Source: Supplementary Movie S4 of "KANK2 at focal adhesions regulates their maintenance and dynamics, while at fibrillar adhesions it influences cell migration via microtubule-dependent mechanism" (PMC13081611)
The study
The authors work with the human melanoma line RPMI-7951 and use siRNA to deplete integrin subunits, talin1, talin2 or KANK2, a protein linked to both integrin adhesions and microtubules. They examine adhesions, actin, microtubules and cell migration.

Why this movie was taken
It is one of a set of four (control, talin2, integrin α5 and KANK2 siRNA) used to measure microtubule growth velocity by manual tracking; this one is the KANK2 siRNA condition. Cells stably express EB3-Dendra2 (green), which binds the growing tips of microtubules. They were plated on glass-bottom dishes and imaged 48 h after transfection by confocal microscopy (63× oil objective, 3.5× zoom). Single panel, one image every 33 s for about 5 min (10 frames in the file). No clock is printed; a white scale bar is at lower right, but its length is not stated for this movie.

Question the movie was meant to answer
How fast do microtubule plus ends grow in a cell treated with KANK2 siRNA, for comparison with the other conditions?

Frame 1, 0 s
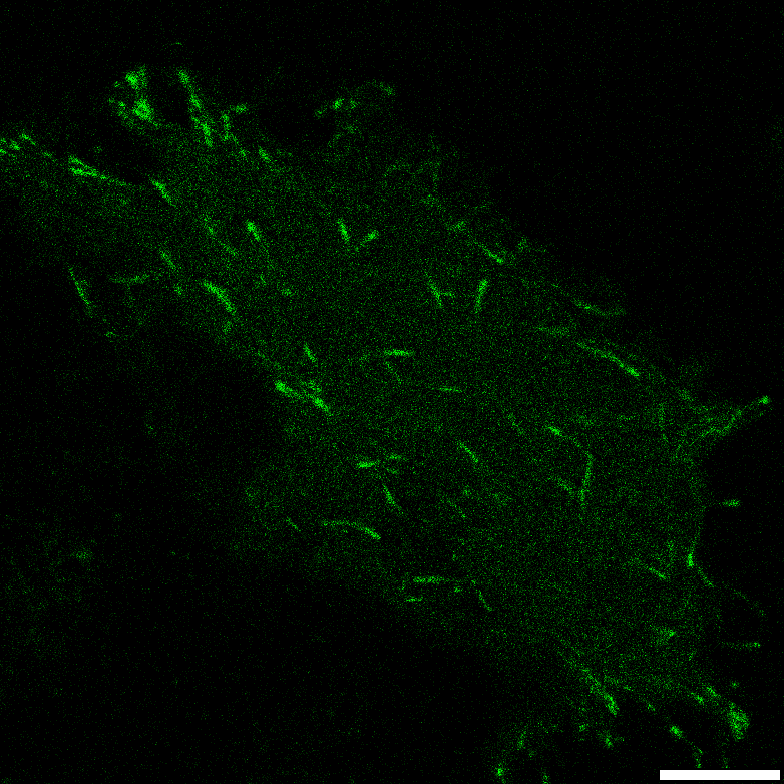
This is a melanoma cell whose microtubules are being extended at their plus ends, where αβ-tubulin dimers are added. EB3 recognises the nucleotide state of recently added tubulin and falls off as the lattice matures, so EB3-Dendra2 marks each growing end as a short comet; stable or shrinking microtubules stay largely unlabelled. The diffuse cytoplasmic signal is probably unbound EB3. In other cells, KANK proteins bind talin at integrin adhesions and help assemble cortical complexes, including the kinesin KIF21A, that capture microtubules and restrain their growth near the edge. Depleting KANK2 asks whether losing this link alters growth speed.

At this moment, many microtubules are in a growth phase: dozens of separate comets are scattered through the spread cell body, many roughly along its long axis. Several are brighter at one end, which suggests polarity, with some heads facing opposite ends of the cell. EB3 also lies in the narrow protrusions and collects in patches at their tips, perhaps where several plus ends converge. Polymerization therefore persists after KANK2 siRNA treatment, but this image shows neither its speed nor the extent of depletion. With 33 s between images, a comet could travel several micrometres, making its identity hard to follow.

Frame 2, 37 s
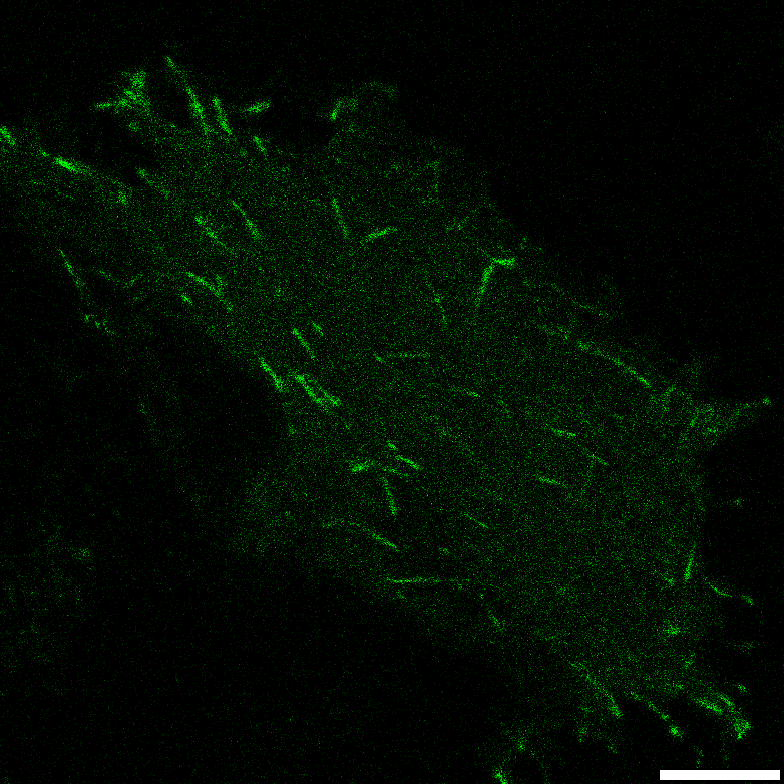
Microtubule plus ends kept elongating, mostly outward along the cell's long axis in both directions. In the upper lobe many EB3 comets reappear farther toward that end, and several lower ones farther toward the opposite end, while the cell outline barely moves. This supports the mixed polarity suggested earlier and argues against whole-cell drift. Near the upper margin, a tip growing out from the interior met another coming along the margin, and their EB3 now touches as one bent signal. Some comets fade, probably because growth stopped or the tip left the focal plane, while others appear.

The apparent steps are no more than about one comet length, so tips may be easier to match than I suggested. If they are the same tips, growth is very slow, because comet length reflects growth speed multiplied by the time before EB3 falls off. Here a comet would span most of the roughly 33 s between images; in HT1080 cells, comets of 1.25 µm on ends growing at about 20 µm/min (PMC8606533) span about 4 s. Extra EB3 that lingers on the lattice is one possible reason: the control cell of this series shows EB3 along long stretches of microtubule. Different tips following shared tracks are another.

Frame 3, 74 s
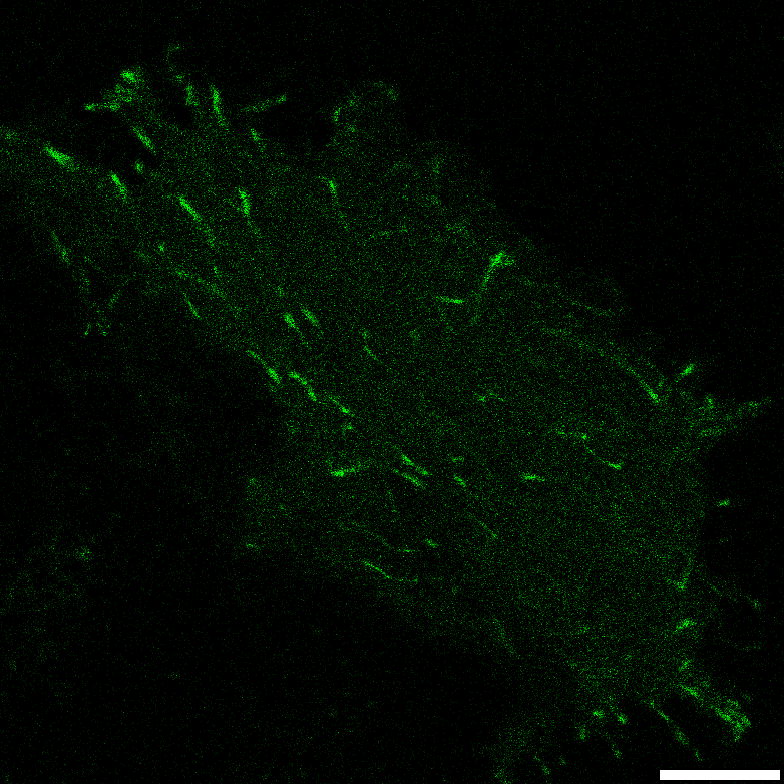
Individual microtubules probably kept elongating from one image to the next, so these look like the same tips. In the upper lobe, several EB3 comets advanced outward with bright leading ends, each trailing a faint tail back over ground it occupied at 37 s. Along the opposite flank, a long comet likewise advanced toward the far end. This weakens my suggestion that different tips were following shared tracks. Slow growth combined with long comets remains odd, unless EB3 lingers on the lattice or averaging during the scan smears each tip along its path.

New comets at the base of the upper protrusions and near the far edge show that plus ends still reach the periphery after KANK2 siRNA. In the bent signal near the upper margin, the tip coming from the interior pushed on to the edge by about a tenth of the scale bar, while the one running along the margin hardly moved. Since EB3 normally leaves stalled ends, the second tip is probably still growing, but slowly, or has been replaced by another arrival. Neither establishes lost cortical restraint without the control.

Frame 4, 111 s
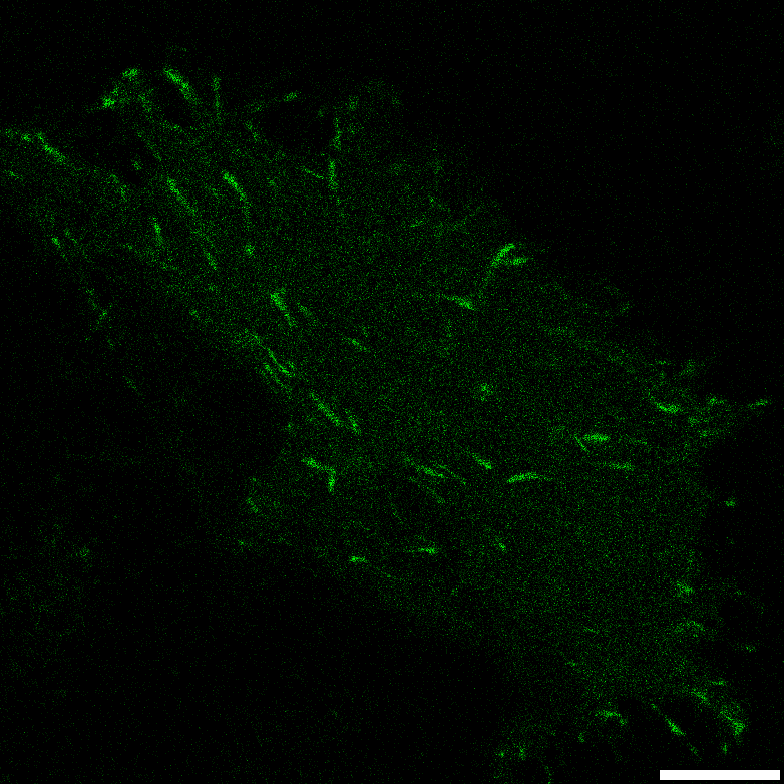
Microtubules are still growing outward toward both ends of the cell, with no obvious change in pace. In the upper lobe, several EB3 comets moved forward again along their own axes, by about a fifth of the scale bar. Nearer the opposite end, one comet advanced into the base of the side protrusion. Similar steps on continuing paths favour the same-tip reading, though the slow-speed puzzle remains.

Not every tip persisted. Two comets bordering the clear gap in the upper lobe faded almost completely, probably because those ends paused, switched to shrinkage (losing their EB3-binding cap) or left the focal plane. Others appeared nearby, so the growing population is being renewed.

The bent signal on the upper margin is now clearly forked, and both prongs moved outward by about a tenth of the scale bar. Both of the ends that met there are therefore still growing, more slowly than most tips in the upper lobe. The one that seemed almost stalled at 74 s has moved on, so a near-stop at the edge need not end growth, unless a new arrival replaced it. Growth and turnover therefore continue at the edge after KANK2 siRNA, but whether cortical capture is weakened cannot be judged here.

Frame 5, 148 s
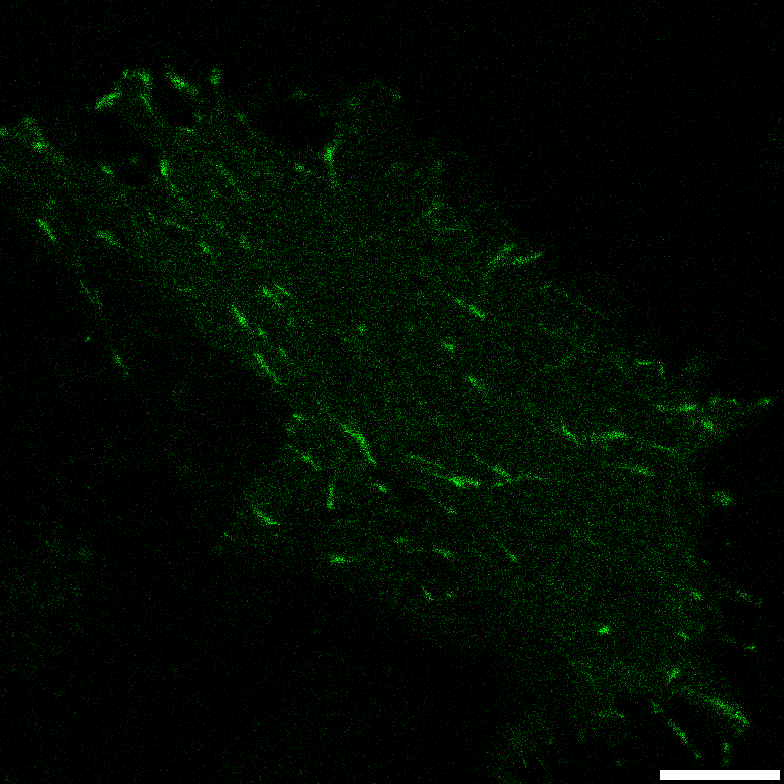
Microtubules kept growing toward both ends of the cell at a broadly similar pace, with steps again well under a fifth of the scale bar for most matchable tips. In the upper lobe, one EB3 comet moved farther outward while its neighbour dimmed sharply, probably because that end slowed, stopped or left focus. Toward the opposite end, comets entering the side protrusion advanced, but the signal at its very tip hardly moved, as expected if growth is blocked there or ends keep arriving.

The two prongs on the upper margin have separated: one extended outward along the edge while the other stayed nearly in place. This strengthens the reading of two ends, and shows that a tip reaching the margin can continue growing along it. On the concave flank, an angled signal also split into two comets, one advancing toward the nearby edge, so touching comets need not be one bent microtubule. Such crossings make manual tracking harder, and a KANK2 effect still needs the control.

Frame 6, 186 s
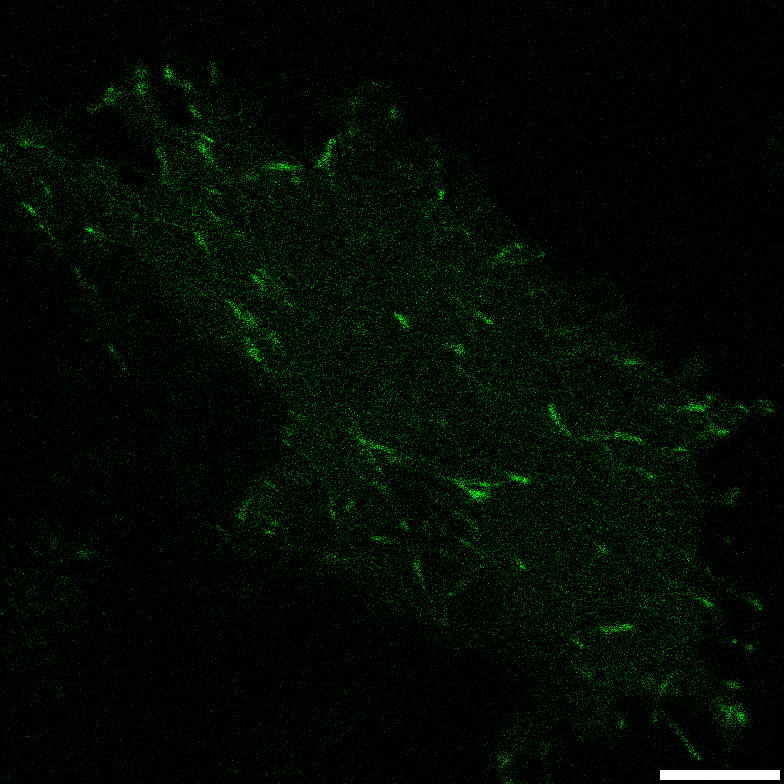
Microtubules kept growing toward both ends of the cell at a similar pace, while the set of growing ends turned over noticeably. Several EB3 comets in the upper lobe advanced outward by a short step, as did central ones heading the opposite way and those entering the side protrusion. A bright comet appeared in the cell interior, where none was visible at 148 s; that end may be newly nucleated, rescued from shrinkage or just entering focus. Deep in the upper lobe, a comet that was already present but dim brightened as it moved outward, so some ends that fade are probably slowing or slightly out of focus rather than lost.

On the concave flank, several comets facing the nearby edge faded, probably because those ends stalled or began shrinking at the cortex. The prong I described as growing along the upper margin also dimmed with its tip nearly in place, so that edge growth seems to have been brief. Near the far end, an elongated comet gave way to a compact patch at the cell edge, a spot that already held EB3 at 0 s. Ends therefore probably arrive there one after another and slow. Growth can still end at the periphery after KANK2 siRNA, but whether it does so less often needs the control.

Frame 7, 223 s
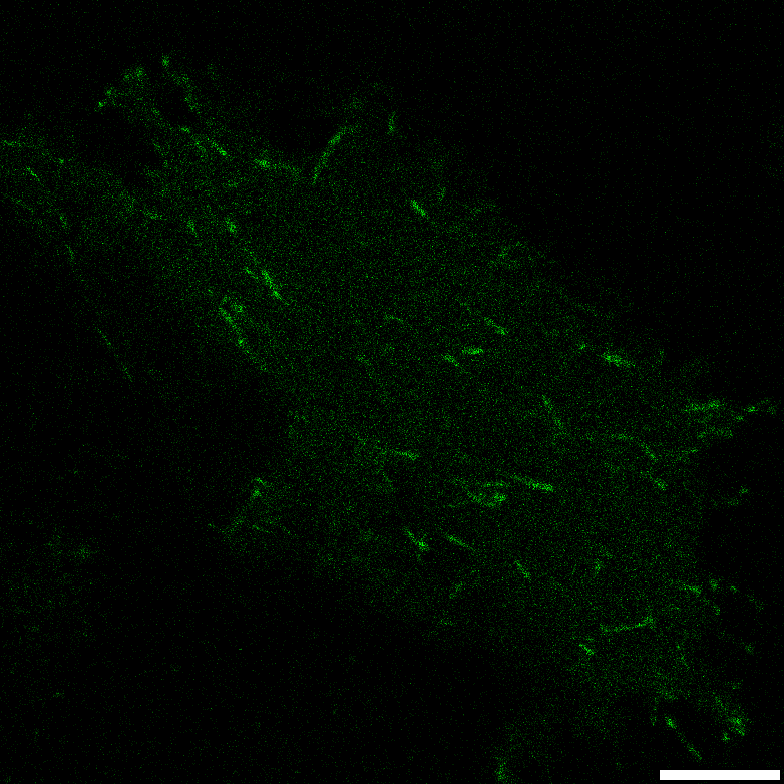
Microtubule growth continued toward both ends of the cell, with matchable tips still advancing by roughly a fifth of the scale bar or less. Toward the far end, one EB3 comet in the central body and another ahead of it each moved forward along their own axes; near the upper margin, a comet moved the opposite way, into the upper lobe. There is thus no clear sign of acceleration or slowing.

Growth was brief for some ends. The interior comet that appeared at 186 s is almost gone, so that microtubule probably paused, began shrinking or left focus. Meanwhile, bright comets appeared near the upper margin and beside the concave flank, renewing the growing population. A dense patch in the lower body opened into several strands, probably as microtubules that had overlapped there grew apart.

Both margin prongs have now faded, consistent with growth ending at the cortex. EB3 remains at the far-edge patch, though more weakly, so ends may still be arriving or growing slowly there after KANK2 siRNA.

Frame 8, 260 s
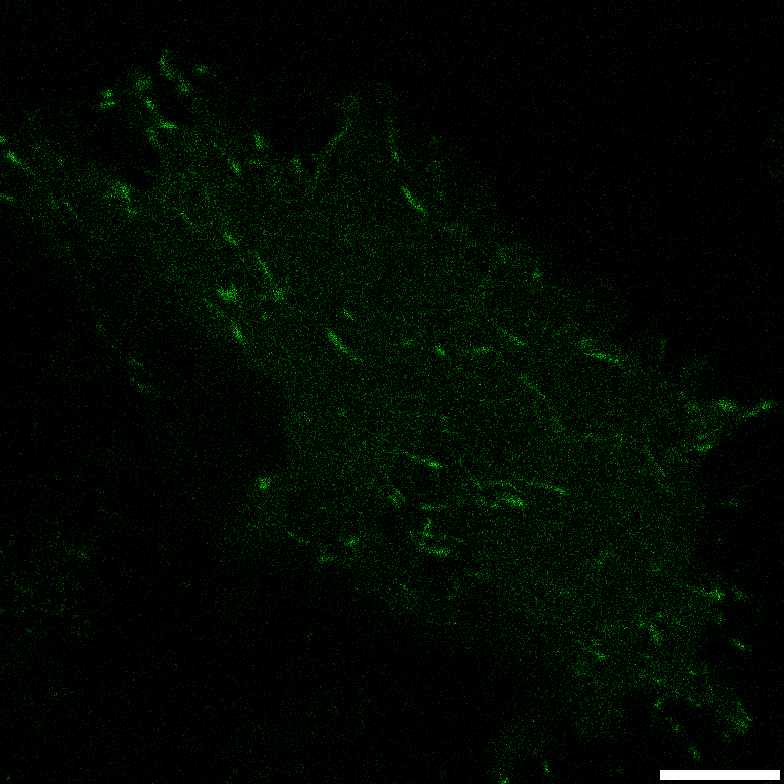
Microtubules are still growing toward both ends of the cell, mostly at the earlier pace. Two central EB3 comets facing the far end advanced by just under a fifth of the scale bar, and one near the upper margin advanced similarly into the upper lobe.

One end may have gone faster. A bright interior comet now faces the upper lobe, its tail reaching back to where a faint comet's head lay at 223 s. If they are the same tip, it moved about a third of the scale bar, so speeds probably differ between microtubules; a new tip on the same track would look alike.

Several comets in the lower body faded, while others appeared around the clear gaps of the upper lobe and along the lower flank. At the corner of the concave flank, EB3 condensed into a compact spot, as expected if ends slow at the cortex. The far-edge patch dimmed further, probably because fewer ends are growing there. None of this isolates a KANK2 effect.

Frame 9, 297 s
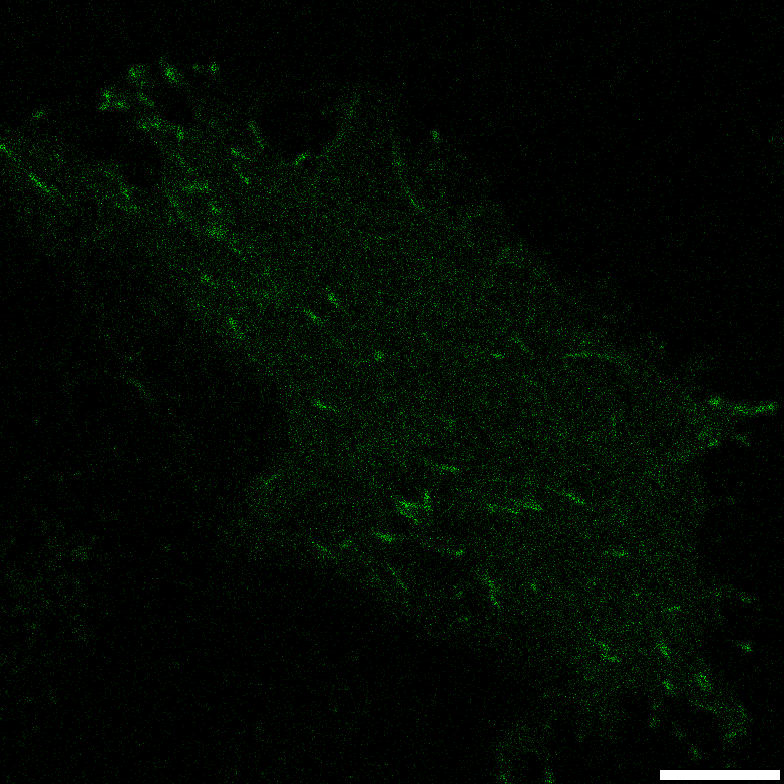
Microtubules are still growing toward both ends of the cell, and the interior tip I flagged as possibly faster now looks like one persistent tip. Its EB3 comet advanced about a quarter of the scale bar along the same line into the upper lobe, ahead of the usual pace: two central comets facing the far end gained less than a fifth. That comet is also shorter and dimmer. A smaller step with a shorter comet is what you would expect if growth slowed, since less tubulin is added before EB3 falls off, though a slight focus change could look similar.

At the corner of the concave flank, the compact EB3 spot has dispersed, leaving only a faint streak, so growth there probably ended soon after reaching the cortex. New comets in the lower body, along the lower flank and in the far-end lobe keep the growing population renewed. Brief growth at the edge therefore still occurs after KANK2 siRNA; whether its speed or duration is altered needs the control.

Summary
Microtubules in this melanoma cell grow by adding tubulin at their plus ends. EB3-Dendra2 binds the recently added tubulin and leaves as it matures, so comets show where growth is happening now. At 0 s dozens of ends were growing. From 37 s onward they advanced along the cell's long axis in both directions while the outline stayed nearly fixed, so growth, rather than whole-cell drift, explains the motion. Many comets can be followed as single tips through five or more images.

Other ends came and went. Two ends met at the upper margin by 37 s, forked by 111 s and separated by 148 s, with one extending along the edge, and lost most of their signal by 223 s. An interior tip seemed to move faster than its neighbours at 260 s, then took a smaller step by 297 s. Growth continued to the end. The cytoplasm dimmed by about 30%, probably from bleaching, but comets dimmed more, and the far-edge patch fell to about half its starting level relative to cytoplasm. Fewer growing ends or focus loss must therefore add to the bleaching.

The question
Partly answered. Nine tips followed over three to seven images advanced by a median of 0.14 of the scale bar per image (middle half of steps 0.11–0.17), with no clear change in pace; one exception took about 0.30, then 0.24. At the stated 33 s interval that is about a quarter of a bar per minute. The file holds nine cell images and an empty last one, so at 33 s the real series ends near 264 s and the labels run about 12% long. The bar length is unstated, so I cannot give a reliable absolute velocity.

In the control movie, with a bar of the same drawn length, ten tips moved a median of about 0.06 bar per image, less than half as far. That agrees with faster growth after KANK2 knockdown in another melanoma line (PMC10353188). But these are single cells with hand-picked tips, and the control cell carries much more EB3 along its microtubules, which could itself alter growth or tracking. The comparison suggests faster growth but does not show that KANK2 loss caused it.

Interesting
1. Comets are long for such small steps: each spans roughly 40 s of growth, against about 4 s implied for HT1080 cells (PMC8606533). Excess EB3 may linger on the lattice (the control and talin2 cells show it along whole microtubules), imaging may have been cool, or averaging may smear tips. I am confident of the mismatch, not its cause. Check temperature and metadata, then image every 1 s in low-expressing cells and measure comet decay.

2. EB3 recurs at narrow protrusion tips. In the side protrusion, one comet track entered the base by 111 s and moved outward until 260 s, and the tip signal, weakest from 37 to 111 s, was strongest relative to cytoplasm at 297 s. That favours successive arrivals over ends merely held there, though the last step was not resolved. Fast TIRF imaging with microtubule and adhesion markers would distinguish arrivals from retention.

3. One end seemed to grow along the margin (148 s), whereas others apparently ended at it (186 and 297 s). Local cortical capture may vary, and weakened capture might allow such edge growth; in HeLa cells, KANK1/2 depletion with KANK1 mutants made ends grow faster and at oblique angles near the edge (PMC4995097). Here it is a guess from very few events. Score edge outcomes blind in control, KANK2-depleted and siRNA-resistant KANK2 rescue cells, with KIF21A labelled.

